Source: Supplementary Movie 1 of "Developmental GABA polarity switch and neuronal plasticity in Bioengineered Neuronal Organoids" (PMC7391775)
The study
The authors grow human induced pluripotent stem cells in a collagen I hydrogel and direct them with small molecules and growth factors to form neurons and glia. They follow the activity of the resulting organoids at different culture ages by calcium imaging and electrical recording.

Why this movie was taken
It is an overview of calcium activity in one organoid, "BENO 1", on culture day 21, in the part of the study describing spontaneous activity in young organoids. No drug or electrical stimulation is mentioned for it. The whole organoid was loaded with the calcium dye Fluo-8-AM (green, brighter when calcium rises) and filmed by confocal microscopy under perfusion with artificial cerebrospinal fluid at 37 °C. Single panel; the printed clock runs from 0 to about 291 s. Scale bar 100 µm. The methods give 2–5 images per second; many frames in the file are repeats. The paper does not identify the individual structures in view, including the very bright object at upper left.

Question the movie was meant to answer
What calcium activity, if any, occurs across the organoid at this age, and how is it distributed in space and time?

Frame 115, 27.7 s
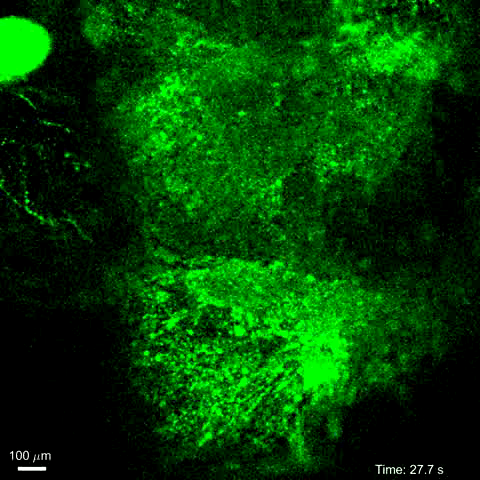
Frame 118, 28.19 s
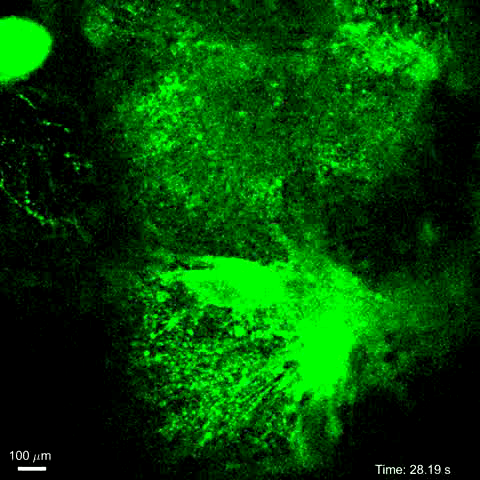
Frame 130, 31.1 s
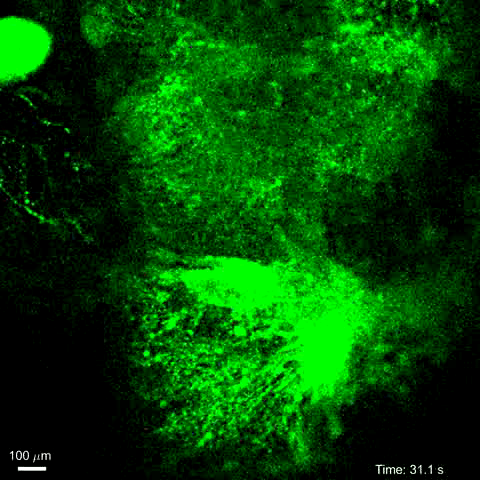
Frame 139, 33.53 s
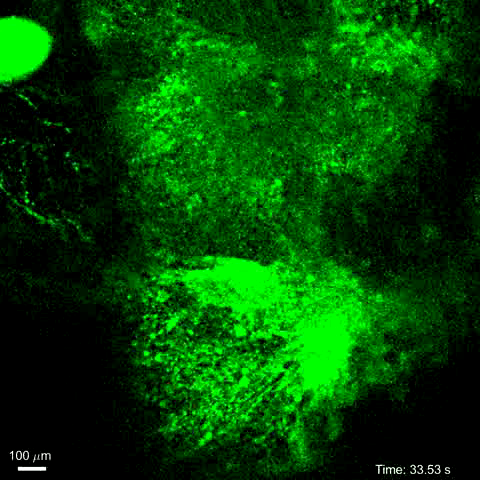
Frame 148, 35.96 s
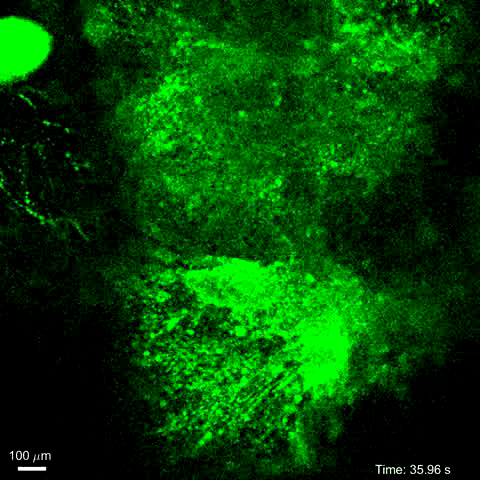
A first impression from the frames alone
Burst cells occupy dim, smooth cores outlined by brighter cells, while the brighter grainy field beside them stays mostly quiet. Frames: just before burst 1 the lens is a finely textured, dim area with a brighter outline, and the patch is a dim centre inside a bright rim. These dim interiors show the clearest jumps. The streaked field, with many bright cell-sized grains, mostly stays flat right up to the border. Inference: the dim cores may be neuropil or rosette- or ganglion-like neuron clusters with low resting calcium, and the grainy field progenitors or glia with heavier loading. Resting dye texture might then predict which tissue belongs to the network. Dim areas have more room to brighten before saturation, which exaggerates the contrast.

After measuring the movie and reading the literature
Burst tissue is smoother, but not dimmer
In one three-week-old human neuronal organoid, two calcium bursts both lit the same mostly smooth-looking patches and largely spared the grainy field beside them, but the patches were not dimmer than that field at rest, the "dim core, bright rim" contrast is largely pixel clipping, and smoothness did not mark active tissue elsewhere.

What this movie cannot show comes first: no staining is registered to it and the video is clipped, so which cells burst, and why they look smooth, is untested. The general version of the idea, that resting texture predicts network membership, was testable and was not supported.

Two spontaneous bursts, 2 of 2, light the same part of the lower lobe (map correlation 0.96) without movement. Lens and patch centre gain 80-94 grey levels; the streaked grainy field gains about 6. Deep in that field 0 of 89 grains respond to both bursts, while 10 of 32 beside the patch do; pseudo-bursts give no false positives. The deep field still rises about 4 levels, above quiet-time variation, by scatter or weak activity. So it is nearly, not wholly, quiet.

The 'dim core' part is mostly wrong. The lens is evenly bright at rest and brighter than the streaked field (155 versus 116). Only the patch has a dark hole, about 57 um across, inside a bright rim. That rim is often clipped at rest, and its unclipped pixels rise to 80-100% of the display ceiling. A smaller true difference remains possible, because the rim also rises less late in decay.

Smoothness works locally. In the lower lobe 27 of 33 smooth tiles respond against 4 of 36 grainy tiles. In the upper lobe only 4 of 85 smooth tiles respond. In Movie 2 the figures are 107 of 254 against 5 of 15, although its lower part leans the predicted way. Movie 3 has no grainy tiles and cannot test it.

The simplest account is a locally connected group of neurons and neurites firing partial network bursts beside tissue not yet recruited. Strands responding together with the patch fit this. The patch hole leads the lens by one 0.49-s sample in both bursts, and scanning order does not explain it. A hub is a possible reading, but two events cannot establish one.

Bright grains as silent glia or progenitors is unlikely as stated: grains inside the lens rise much like the spaces between them late in decay, and the paper's Fig. 4a places active neuron ROIs around a bright band. Fluo-type dyes do load glia preferentially, so some grains may be glia.

The paper already calls the events 'partial' and maps regional activity. Local cluster bursting is known elsewhere, nearest in PMC10534818. What is left as new is one texture border in one lobe.

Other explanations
1. Dim smooth cores = neuropil/ganglion, bright grains = progenitors or glia (first reader). For: Fluo-AM loads glia well and astroglia can have higher resting calcium (PMC11727817); the patch hole is really dim within its rim. Against: active lens and patch are brighter than the grainy field; 10 of 32 grains beside the patch respond, and grains in the lens rise about as much as the spaces between them late in decay; 4 of 85 smooth upper tiles active; no clear link in Movie 2. The neuropil half alone stays possible; untestable without stain. About 0.12.
2. Saturation as the whole explanation. For: clipping hides rim and grain responses. Against: the streaked field has only 3% clipped samples at rest yet stays near flat, also in late decay (+1.6 to +2.8 versus lens +29 to +62). Explains much of the rim contrast, not the quiet field. About 0.08.
3. Out-of-focus light from a bursting mass at another depth. For: the smooth right halo rises (+20 on 40); the deep field's small uniform rise of about 4 fits scattered light (inference). Against: sharp lens edge, resolved strands, dark spots inside the response. Contributor likely; as main cause about 0.15.
4. Motion, focus change or repeated frames: excluded as main cause by no drift and two near-identical maps beside a nearly flat neighbour.

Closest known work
Nearest, opened in passages: PMC10534818 - 3D neuron clusters show cluster-level and sub-network calcium bursts, and neighbouring clusters can burst separately. Same: local bursts bounded by cluster. Differs: microcontact-printed culture; no resting-texture comparison in the passages read. Left as new: only the texture border in one lobe.
PMC7391775 (source, opened): same movie, partial bursts, regional maps; no texture comparison found.
PMC6783273 (opened, passages): clustering of rat cortical neurons promotes local burst initiation; 2D culture.
PMC11727817 (opened, passages): Fluo-4-AM preferentially stains glia; mouse hippocampal slices.
PMC6739638 (opened, passages): synchronized Fluo-4 activity in networks from dissociated human organoids, neural clusters linked by thick neurites.
PMC4622934 (not opened; abstract in search): resting calcium in neurons and astroglia.

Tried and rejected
Low brightness as predictor: wrong sign in the lower lobe. Texture over the whole field: AUC 0.66, p about 0.12; upper lobe 0.56, or 0.61 and 0.48 in tiles at two thresholds. Lower-lobe result is not threshold-dependent (threshold 20: 31 of 33 smooth, 5 of 36 grainy). Texture in Movie 2 weak; Movie 3 lacks grainy tissue. dF/F not used as evidence for 'low resting' tissue, since dividing by rest builds in that answer. 'Bright grains are silent': rejected inside the lens (131 s: grains +29.9, spaces +28.9; 39 s: +40.6 versus +46.9; but 35-37 s, more clipped, +51 versus +65). Inside the patch the few grains rise less than spaces. 'Completely silent field': rejected, rise of about 4 levels. Scan-line explanation for the lead: rejected. Literature searches for resting texture or baseline predicting participation: no match found.

